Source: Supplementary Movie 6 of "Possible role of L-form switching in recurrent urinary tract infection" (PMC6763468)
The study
The authors look for cell-wall-deficient bacteria (L-forms) in urine from older patients with recurrent infection. They use strains isolated from one patient to study how the cells behave with and without phosphomycin, an antibiotic that blocks synthesis of cell-wall precursors.

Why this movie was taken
It belongs to a set of time-lapse movies of patient isolates on different media, with or without the drug. It shows strain ST144, starting from L-forms. In the matching experiment with another isolate, L-forms were placed on osmoprotective medium (rich broth with 0.5 M sucrose and magnesium sulphate, in soft agarose) without phosphomycin; the same is understood here. Time-lapse slides were kept at 30 °C. It is a single greyscale view with no fluorescent marker, apparently phase contrast, in which dense material looks dark. No clock or scale bar is visible in the frames supplied, and the frame interval and pixel size are not stated.

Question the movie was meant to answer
What happens to the shape, growth and division of L-form cells on osmoprotective medium once the antibiotic is absent?

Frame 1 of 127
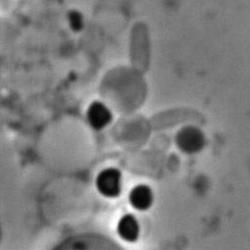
These are E. coli that have been living without an intact cell wall. Normally a peptidoglycan mesh between the inner and outer membranes bears turgor and holds the cell as a rod, while MreB-directed synthesis elongates it and FtsZ-directed synthesis builds the septum. Phosphomycin blocks MurA, the first committed step in making wall precursors, and sucrose in the medium keeps wall-deficient cells from bursting. With the drug gone, MurA can work again, so the experiment asks whether these cells can rebuild a wall, regain rod shape and divide regularly, or stay as L-forms. In other work, E. coli L-forms made with the same drug returned to rods within hours of its removal when held in a narrow space [PMC7991099].

At the start no cell is an intact, dense rod. A few rounded or angular bodies are strongly phase-dark, so their cytoplasm is concentrated, either because it is well retained or because it has shrunk and condensed. One has a flattened side and a paler centre, perhaps because its cytoplasm is pressed against an enlarged periplasm or a neighbouring vesicle. A moderately dense sphere lies apart from them. Around them are pale spheres, the largest more than twice as wide as a rod, and two pale rod-shaped bodies, whose outlines suggest some wall persists there. They may be cells that have lost cytoplasm, or live cells whose contrast is lowered by the sucrose. The granular material nearby is probably lysis debris. One frame cannot show which cells are viable.

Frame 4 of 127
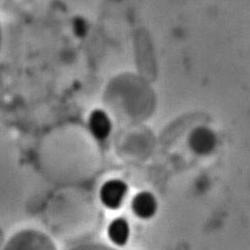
The upper pale rod may already be growing: it lengthens by about a tenth at constant width, as expected if it still has a working side wall, although part of that gain could be its lower pole sliding out from behind the large sphere. The densest cells keep their cytoplasm and begin to change shape, but none has divided or become a regular rod. The one against the large pale vesicle goes from angular to a smoother, narrower oval. That could be early wall-guided reshaping, but turning or relaxing against its neighbour would look similar. In the lower trio no cell clearly enlarges. The flat-sided cell keeps its flat face as that face tilts, so the flattening is a lasting feature of the cell, probably cytoplasm pressed by a fluid-filled periplasm or unseen membrane compartment.

The round pale bodies swell. The upper sphere and large vesicle enlarge modestly, and the upper sphere's denser contents form a clearer crescent around a pale region, as expected if the cell is growing or water enters a poorly supported envelope. The curved pale rod fades and separates from the lower sphere without lengthening, so it may be a spent envelope. The isolated, moderately dense sphere shows no clear growth.

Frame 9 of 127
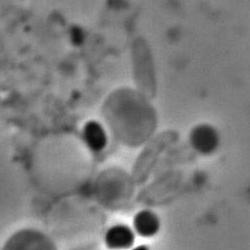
The upper pale rod keeps lengthening, by another tenth at unchanged width, which swelling would not do; the simplest reading is side-wall synthesis in a living cell. The cluster below rearranges, but its dense cells do not visibly divide or recover a rod shape. Mid-interval, the lower pale sphere, the curved rod and the dense trio shift together in one abrupt step. That suggests passive mechanical release, perhaps a loosened membrane contact or movement in the soft agarose, since growth would displace them gradually.

The flat-sided cell's straight face turns with it, away from the right-hand neighbour, strengthening the case that something attached to or inside its envelope presses the cytoplasm. The oval cell keeps its shape and lengthens little; the right-hand and isolated spheres also change little in size, so the dense cells show no sign of wall-guided elongation.

The upper sphere keeps enlarging and loses its pale indentation as its contents spread out, probably through growth, fluid redistribution or rotation. The curved rod is distinct again, so its earlier fading was at least partly orientation or focus; it remains pale and does not lengthen, consistent with a spent envelope.

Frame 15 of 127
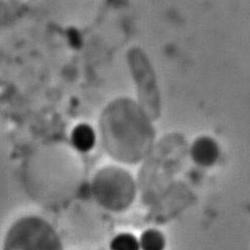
One cell is now clearly growing as a rod: the upper pale rod lengthens by about a fifth, steadily from step to step and at unchanged width, and its contents become more granular. Extension along one axis at fixed width fits MreB-guided side-wall synthesis, so this cell either kept part of its wall or had already rebuilt one.

The dense cells show no such growth. The one beside the large pale vesicle shortens from an oval to a nearly round outline, mostly late in the interval, as its tilt disappears. A rod-shaped cell turning end-on would look the same, but either way this weakens my earlier suggestion of early wall-guided reshaping. The isolated sphere keeps its size and density, and the lower dense pair turns about itself without visible division.

The lower pale sphere enlarges slightly and its contents spread more evenly, while the upper sphere lengthens and again separates its denser contents from a pale margin. Growth, with cytoplasm pulling away from a poorly supported outer membrane, is a likely cause, though water entry and rotation could contribute. The curved rod loses its outline and merges into a mottled mass, probably envelopes collapsing together.

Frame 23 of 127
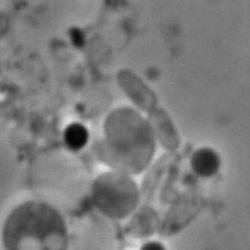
The upper pale rod has a working division system as well as rod growth. It lengthens steadily by another quarter, then narrows near its middle, first clearly about halfway through the interval, and ends as two similar segments joined at a waist, each about as long as the whole rod was at the start of the movie. Growth at nearly constant width to twice the starting length, followed by mid-cell constriction, fits MreB-guided wall synthesis and FtsZ-directed septation, although separation is not yet evident. Sucrose probably lowers this cell's contrast, so density is a poor guide to viability.

The large rounded cells remain irregular. The upper one develops a notch and a paler lobe beside its denser contents, probably a membrane bulge, while the lower sphere enlarges slightly. The large cell at the cluster's edge shows two pale compartments, probably fluid-filled vacuoles, as it moves into view. The very dense, compact spheres neither elongate nor divide, so they may be dormant or dying.

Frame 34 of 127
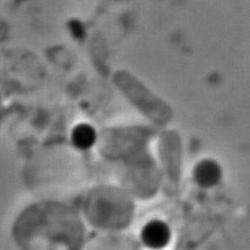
The rod completes division, and both daughters go straight back to growing. The joint between them bends near the middle of the interval, then opens into two rounded poles, and each daughter lengthens by roughly 40 to 50% at almost constant width. That confirms septation and wall synthesis along the sides, so this lineage has working rod growth without the drug.

The large upper cell instead turns from a broad oval into a bent, two-lobed body. Its upper end flattens and extends sideways, and a waist deepens from both sides, but the lobes stay joined. It is probably growing with wall synthesis patchy or wrongly oriented, possibly with an attempted division; pushing or adhesion from the daughter rods touching its corner could add to the bending. The sphere below becomes broader and squarer, also suggesting uneven expansion or neighbour contact.

Beside the mottled envelopes a mid-density sphere becomes distinct and enlarges, then vanishes within one frame step late in the interval, and a very dense sphere lies in its place. Either it burst and the dense neighbour that had slipped out of view was drawn into the space, or its own cytoplasm condensed abruptly. The other compact, very dense spheres again do not grow, fitting dormancy or death. A second pale rod near the small dense body becomes distinct, though focus may have revealed it.

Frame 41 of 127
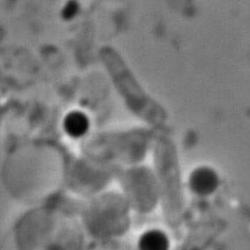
The large irregular cell seems to be breaking into separate bodies, while the daughter rods keep elongating. Its waist tightens first, then a pale gap opens between the lobes, and the lower lobe ends as a narrower oval. This may be a misplaced FtsZ-driven division or simple membrane scission, as seen in other L-forms when surface area outgrows volume; a thin bridge outside this plane cannot be excluded.

Beneath the upper lobe, a small rounded body appears early and expands into a broad, irregular mass reaching toward the lower lobe. It gains area too quickly for ordinary growth alone, so it is probably a lobe extruded by a neighbour or rising into focus. The lower sphere also becomes indented and lobed, suggesting uneven envelope expansion or crowding.

The two rods each lengthen by roughly a quarter to a third, both at nearly rod width, so side-wall synthesis persists. The upper rod's off-centre kink is not yet a division. The very dense spheres still do not grow.

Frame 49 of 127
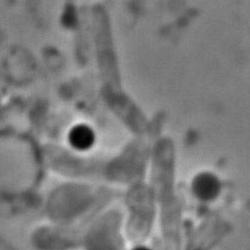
Two growth modes run side by side: walled rods extend along one axis, while neighbouring irregular cells draw out into whatever space they find. The upper daughter rod lengthens by about 40% at near-constant width, so MreB-guided side-wall synthesis continues. Its kink sharpens into a notched bend, as the parent's joint did before separating. This is probably an off-centre septum, though no gap is visible. The lower rod also lengthens, extending out of view, and gains a slight offset that may be an early division site.

The upper irregular lobe stretches into a long band with a dense wedge at one end, and sends a narrow arm between the rods. A soft envelope expanding under internal pressure and moulded by its neighbours would do this. The band is also far narrower than the sphere it came from, however, so side-wall synthesis may be starting in parts of it, as expected of an L-form beginning to revert. A continuous pale gap opens beneath it, isolating a teardrop-shaped body with a tapered tail; the broad mass noted earlier is therefore now a distinct body. The former lower lobe narrows and becomes segmented, possibly fragmenting. The highly dense spheres are displaced without enlarging, so growth around them probably pushes them passively.

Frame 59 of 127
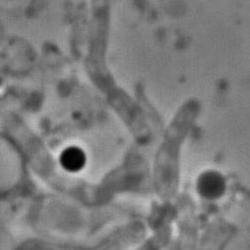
Walled growth continues, but one wall-deficient neighbour appears to fail. The former lower lobe, already segmented, shrinks early and ends as a small, dark, ragged clump, most simply explained by envelope rupture or collapse. The rod beside it keeps advancing: its free pole moves past the upper rod's tip as the body bends outward. Its earlier offset now looks like its lower end, so it may have divided there, but debris hides the junction.

The upper rod also lengthens. Its notched bend rounds without opening, weakening my reading of it as a septum; a shallow waist farther down is a better candidate, though no gap is visible.

The irregular band lengthens greatly, curving into a crescent whose far arm squeezes along the large vesicle at roughly the width of a rod, while its thin arm extends beside the upper rod. Lengthening with narrowing toward rod width fits a cell resuming side-wall synthesis on a misshapen body; soft-envelope expansion guided by obstacles could also contribute. A narrow pale stripe now partly crosses the crescent, perhaps incipient scission or a fluid compartment. The teardrop body below broadens and pales, consistent with flattening or swelling, though focus may contribute.

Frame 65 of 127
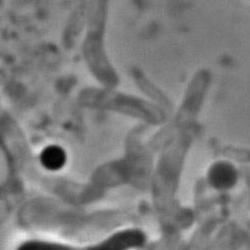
The upper rod divides, confirming the shallow waist as its septum rather than the rounded bend above it. The waist tightens first; the segment below then hinges and swings through tens of degrees, mostly in the second half of the interval, exposing two new poles that still touch. Septal wall cleavage would leave such a weak hinge, while growth of the rod and pressure from neighbours probably drive the swing.

The right-hand rod lengthens, its free pole advancing as its tapered lower part emerges beside the collapsed clump. A narrowing near its middle may be a new division site, though the irregular cell's arm overlaps it there.

The irregular cell pushes a lobe into the space the swinging daughter vacates, again behaving as a soft envelope. Its pale stripe does not open, weakening my scission idea. At the lower edge, an elongated, lobed cell turns intensely phase-dark within two frame steps, early in the interval, while its neighbours keep their contrast and sharpness. Abrupt condensation of its cytoplasm, as when a cell loses water or dies, is therefore likelier than a change of focus, and it shows that the very dense state can be acquired suddenly.

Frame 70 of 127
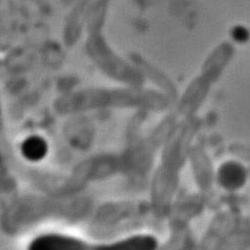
Walled growth and division accelerate through the colony. The right-hand rod narrows at the earlier waist until a pale break sets off its upper segment, supporting septation there, though overlapping cells could hide a bridge. That segment gains a second constriction late in the interval, probably the next FtsZ-directed septum. The swung daughter lengthens by roughly a quarter as it straightens, while its sister's new pole bends and slides along its flank: they touch but are no longer hinged, so their envelopes have separated.

The irregular cells divide without a regular rod septum. The teardrop body narrows, then pinches off a small oval at its tapered end, probably by membrane scission. In the band, the far arm pales over a thin dense rim and a pale compartment appears nearby, suggesting fluid-filled vacuoles or flattening. A pale vesicle appears abruptly around dense granules, probably swelling debris or a body entering focus. The flanking dense spheres move apart without growing, consistent with expanding neighbours pushing them outward.

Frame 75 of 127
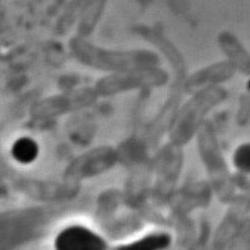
Division now runs through the walled rods faster than their daughters can spread apart. The right-hand segment's second constriction deepens, then gives way abruptly; the outer daughter springs upright and later tips back over, still touching its sister, as expected when the septal wall splits and growth pushes on the new poles. The swung daughter divides near its middle by mid-interval, and one product already shows another waist. The bend in its sister narrows into two touching poles, so I was wrong to dismiss it as a septum: it was probably a slow or misplaced one. A rod lower in the right-hand group also separates from its neighbour.

The irregular band splits too. Its far arm narrows and detaches by mid-interval, before its end comes back into contact, and a second neck tightens at the other side, setting off an oval body from the dense node. The oval is only about a fifth to a quarter wider than the walled rods, so septation on a body regaining wall is as good an explanation as membrane scission. Pale compartments in the far arm support vacuoles. The thin arm lengthens and bows outward without reaching rod width, probably still a soft extension moulded by the crowd.

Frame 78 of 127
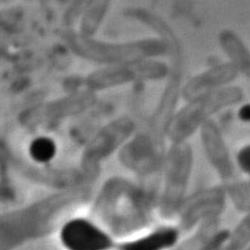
The walled rods keep dividing and pushing their daughters apart. The central rod's waist sharpens into a joint between two segments, and its neighbour toward the dense sphere pulls away from its pole. In the right-hand group, a short rod becomes two offset segments as the joint between them bends, as expected when growth pushes on a nearly finished septum.

The irregular cells rearrange more abruptly. The oval body stays against the dark node until late, then swings away, bending sharply. Its neck to the node had already tightened, so this probably completes a division between them under pressure from the crowd, whether by septation or membrane scission; simple unsticking would look similar. The node is left as a rounded body with denser contents to one side. The freed oval has parallel sides and looks more like a stout rod than a vesicle. Below, a lobed mass closes around its pale centre as a squarish ring, either a vacuolated cell or a curled one whose ends now meet.

The thin arm's tip extends and tapers without reaching rod width. The nearby dense sphere is displaced without growing.

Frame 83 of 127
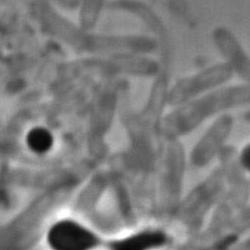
One product of the irregular band now looks like a rod. The oval body swings upright early and keeps parallel sides only slightly wider than its walled neighbours, and its sharp lower bend becomes a division joint: the upright part shows a rounded lower pole distinct from the curved cell beneath. This is the movie's clearest sign of a misshapen L-form descendant regaining rod form, probably as side-wall synthesis resumes. I previously read its swing mainly as release from the node; stress stored at a nearly finished septum probably contributed. In the right-hand group, a rod first tilts upright, then abruptly flips to the opposite slant late in the interval, as though its lower attachment gave way. The chain above it straightens and lengthens, while the nearby dense sphere is displaced out of view.

Among the irregular cells, the ring's pale centre steadily expands and one side thins to a dense rim. An enlarging vacuole fits this, but a curled cell stretched by its neighbours would look similar. The node also loses its round outline and becomes elongated and angular, probably a soft envelope compressed by crowding. Toward the debris, cell outlines blur together, perhaps because cells now overlap in depth.

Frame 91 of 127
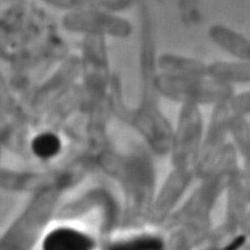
Rod growth and septation are now reorganising the colony. In the right-hand group a rod gains a waist mid-interval, kinks there, then swings abruptly in line with its neighbours, as expected when a nearly split septum acts as a hinge. Nearer the debris, one of the rods lying across the colony divides: its debris-side part becomes a separate slanted daughter, while the other part is carried outward ahead of a lengthening upright column of cells. That column stands where the freed oval body swung upright and shows a dark joint partway along, so it is probably that body growing and preparing to divide as a rod, although overlapping cells blur the middle of the interval. Growth from beneath probably supplies the push.

The thin arm straightens as those rods move past it. Its base ends as a rounded, club-shaped body that slides free of the cells below, so much of its bow was probably imposed by crowding.

The squarish ring opens abruptly late on into a tapered hook, its pale centre now continuous with the space outside. This favours a curled cell over my enlarging vacuole, though a burst vacuole could leave a similar arch.

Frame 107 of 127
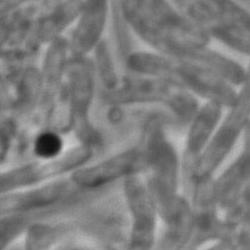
The walled rods keep multiplying, while at least one soft cell is drawn out and seems to break. Beyond the thin arm, rods lengthen into the open medium and by the end lie side by side in a tight array; growing in confinement, they align because sliding along neighbours is easiest.

The arm's club-shaped base first spreads into a U-shaped junction with a short side branch, so it belonged to a forked soft cell rather than a simple club. The base then flattens into a broad band, part of a long S-shaped outline. Late on, that bend is replaced by a gap holding a small ring-like vesicle, as membrane scission would leave, though local lysis or a focus shift is possible.

The angular node stretches into a tall wedge, and a rounded lobe becomes distinct beside it, probably pushed out or coming into focus. The hook flattens and leaves view, so whether it was curled or vacuolated stays unresolved. The dense sphere still does not grow.

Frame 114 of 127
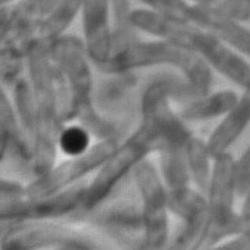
The irregular node is still being reshaped. Wedge-shaped at first, it draws out an arm at its upper end, which curls into a hook beneath the band at about the width of a stout rod, while its lower part spreads into a branched junction with the slanted cell and those below. A misshapen body that lays down side wall at more than one place would grow such limbs, and regenerating E. coli giant protoplasts do form three or more poles [PMC6463199]. A soft envelope expanding into free space could look alike, and overlapping cells could mimic some branches.

The rods respond to crowding differently: they keep their width and turn as stiff units. One to the right holds its slant until late, then abruptly swings nearly flat, its lower end away from the cell below. That probably released stress at an old division joint or contact.

The ring-like vesicle vanishes early, and faint bodies later appear elsewhere in the same pale pocket. They probably drift through fluid in and out of focus, so I should not have used that vesicle as evidence of scission. The dense sphere shifts about one diameter as cells crowd around it, without clear growth.

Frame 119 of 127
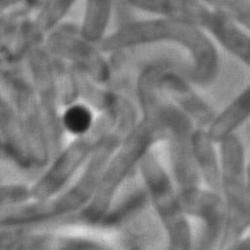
At least one rod is now loose enough to move through the fluid pocket as an independent body. The rod that earlier swung flat beside the node's hook levels out, then a rod of similar size appears within the pocket and reverses its slant at successive time points. It is probably the same cell, set free by separation or loss of contact, although the crossing itself is not seen. Drift and flow could turn it this fast, and flagellar swimming is possible, but growth alone could not.

Below the node, the apparent branched junction resolves mid-interval into parallel slanted cells with pale gaps between them, so overlap explains part of the branching I credited to the soft cell. The band's far end curls into a smoother, deeper hook over the node's hook, as growth against obstacles would bend a flexible filament; whether the two join as one S-shaped cell remains unclear. The dense sphere is pushed toward the pocket without growing.

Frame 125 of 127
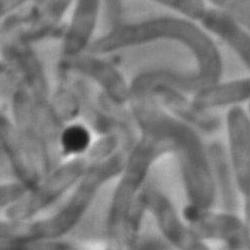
The drawn-out soft cell now looks like one continuous S-shaped filament, because the band's far curl closes in on the node's hook until no gap is visible between them by the end. Overlap could still mimic a join, but this weakens my earlier idea that the band had broken from the node. The node's lower part also resolves into one smooth, broad limb with a rounded end, so less of the "branching" was real. Growth of a flexible, poorly shaped envelope among obstacles would fold a cell this way. A small dense granule stays beside the limb's tip from mid-interval, perhaps a bleb or debris.

Growth and crowding move the other cells. A curved cell emerging from the debris advances its rounded end to the node, while the slanted cell below turns more upright, opening a gap behind it. The right-hand rod holds its slant, then abruptly swings nearly flat, probably as a contact releases. The dense sphere is displaced by most of its diameter without growing.

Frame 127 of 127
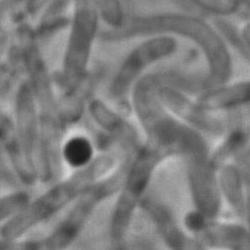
The colony ends still mixed: walled rods grow and divide beside an S-shaped filament that has not divided into rods. The filament stays continuous while the curved cell beside it swings away, so its two curls are more likely one cell than two touching. Its outer bend does not measurably widen and is about as wide as the stouter rods. An even, rod-like width suggests that side-wall synthesis is at least partly restored there, while septation lags. Its broad limb shifts mainly together with the surrounding cells, so two frames cannot show its growth.

The curved cell's rounded end probably flips from the node into the fluid pocket within one frame step, and the cell then settles curved along the filament. That is too abrupt for growth, so a released contact or hinge is likely. The slanted cell below gains a late, sharp waist beside a dense patch, a possible septum, although a crossing neighbour could mimic it.

The granule at the limb's tip rounds up and becomes clearly larger, favouring a bleb over debris, though focus could contribute. The very dense sphere is carried along with its neighbours and still has nearly the area it had at the start, so without the drug, recovery remains uneven.

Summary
E. coli holds its rod shape with a peptidoglycan wall: MreB guides side-wall synthesis and FtsZ builds the septum. Cells lacking a complete wall have soft envelopes that bulge, deform against neighbours and split irregularly. Here, with the drug absent, rod growth takes over most of the field; without a clock, times are frame numbers.

At frame 1, dense spheres, pale spheres and two pale rod-shaped bodies lie beside debris. The upper pale rod grows from the start at constant width, doubles in length in about 24 frames, constricts by frame 23 and divides by frame 34. Its daughters keep growing, and further divisions at frames 65–78 help build a crowded rod colony by frame 91. Daughters often swing on nearly split septa.

The upper pale sphere, over twice a rod's width, becomes two-lobed (frame 34), seems to separate (frame 41), and narrows into a long band that also splits (frames 49–78). One lobe collapses by frame 59. An oval piece of the band comes free, stands upright as a stout rod by frame 83 and probably grows into a column of cells by frame 91. Other irregular cells are drawn into arms and hooks, and one S-shaped filament remains at frame 127, its ancestry uncertain through the crowd. The compact, very dense sphere I could follow throughout never grows.

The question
Largely answered. Without the antibiotic, the population moves from spheres and irregular cells to rods that elongate at nearly constant width and divide by mid-cell constriction (frames 1–34, then 65–91). There are two sources. One rod was already rod-shaped at frame 1, so it had reverted earlier or never fully lost its wall. The other is probably a sphere: its descendants lobe, narrow to near rod width and pinch (frames 34–78), and one product, about a fifth wider than neighbouring rods, takes rod form (frames 78–91). The companion movie of the other isolate shows this route more plainly: round L-forms become lobed and Y-shaped, then rods fill the field. It also agrees with reversion of phosphomycin-induced L-forms in other work [PMC7991099].

Reversion is incomplete, since irregular cells remain at frame 127. Crowding blurs the sphere's lineage around frames 86–89, and cells entering from outside the view may have contributed rods. No wall marker proves which cells have peptidoglycan. With no stated frame interval, growth rates cannot be given in real time.

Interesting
First, pale bodies grew while the compact, very dense spheres did not: the one followed from frame 1 to 127 changed area by under a tenth while the first rod lineage doubled several times. The dense state can also arrive suddenly, as when a lobed cell darkened within two frames (frames 59–61). The dense cells may be dormant or dead, with condensed cytoplasm; yet large dark cells in the companion movie do proliferate, so density alone is no viability test. I am sure of the difference, unsure of its cause. Viability and membrane-potential dyes and quantitative phase imaging would test it.

Second, the S-shaped filament is smooth, even in width and about as wide as the stouter rods (frames 125–127). It may be partly reverted, with side-wall synthesis restored before septation. Confidence is low, since overlapping cells could mimic its continuity. Fluorescent D-amino acids with labelled MreB and FtsZ would show where wall is made.

Third, daughters swing abruptly at division joints (frames 65, 75, 91), suggesting that septal cleavage leaves a hinge loaded by growth and crowding. I am moderately confident; contact release could look similar. Faster imaging with a membrane dye, sparse versus crowded cells, and amidase mutants would separate these.

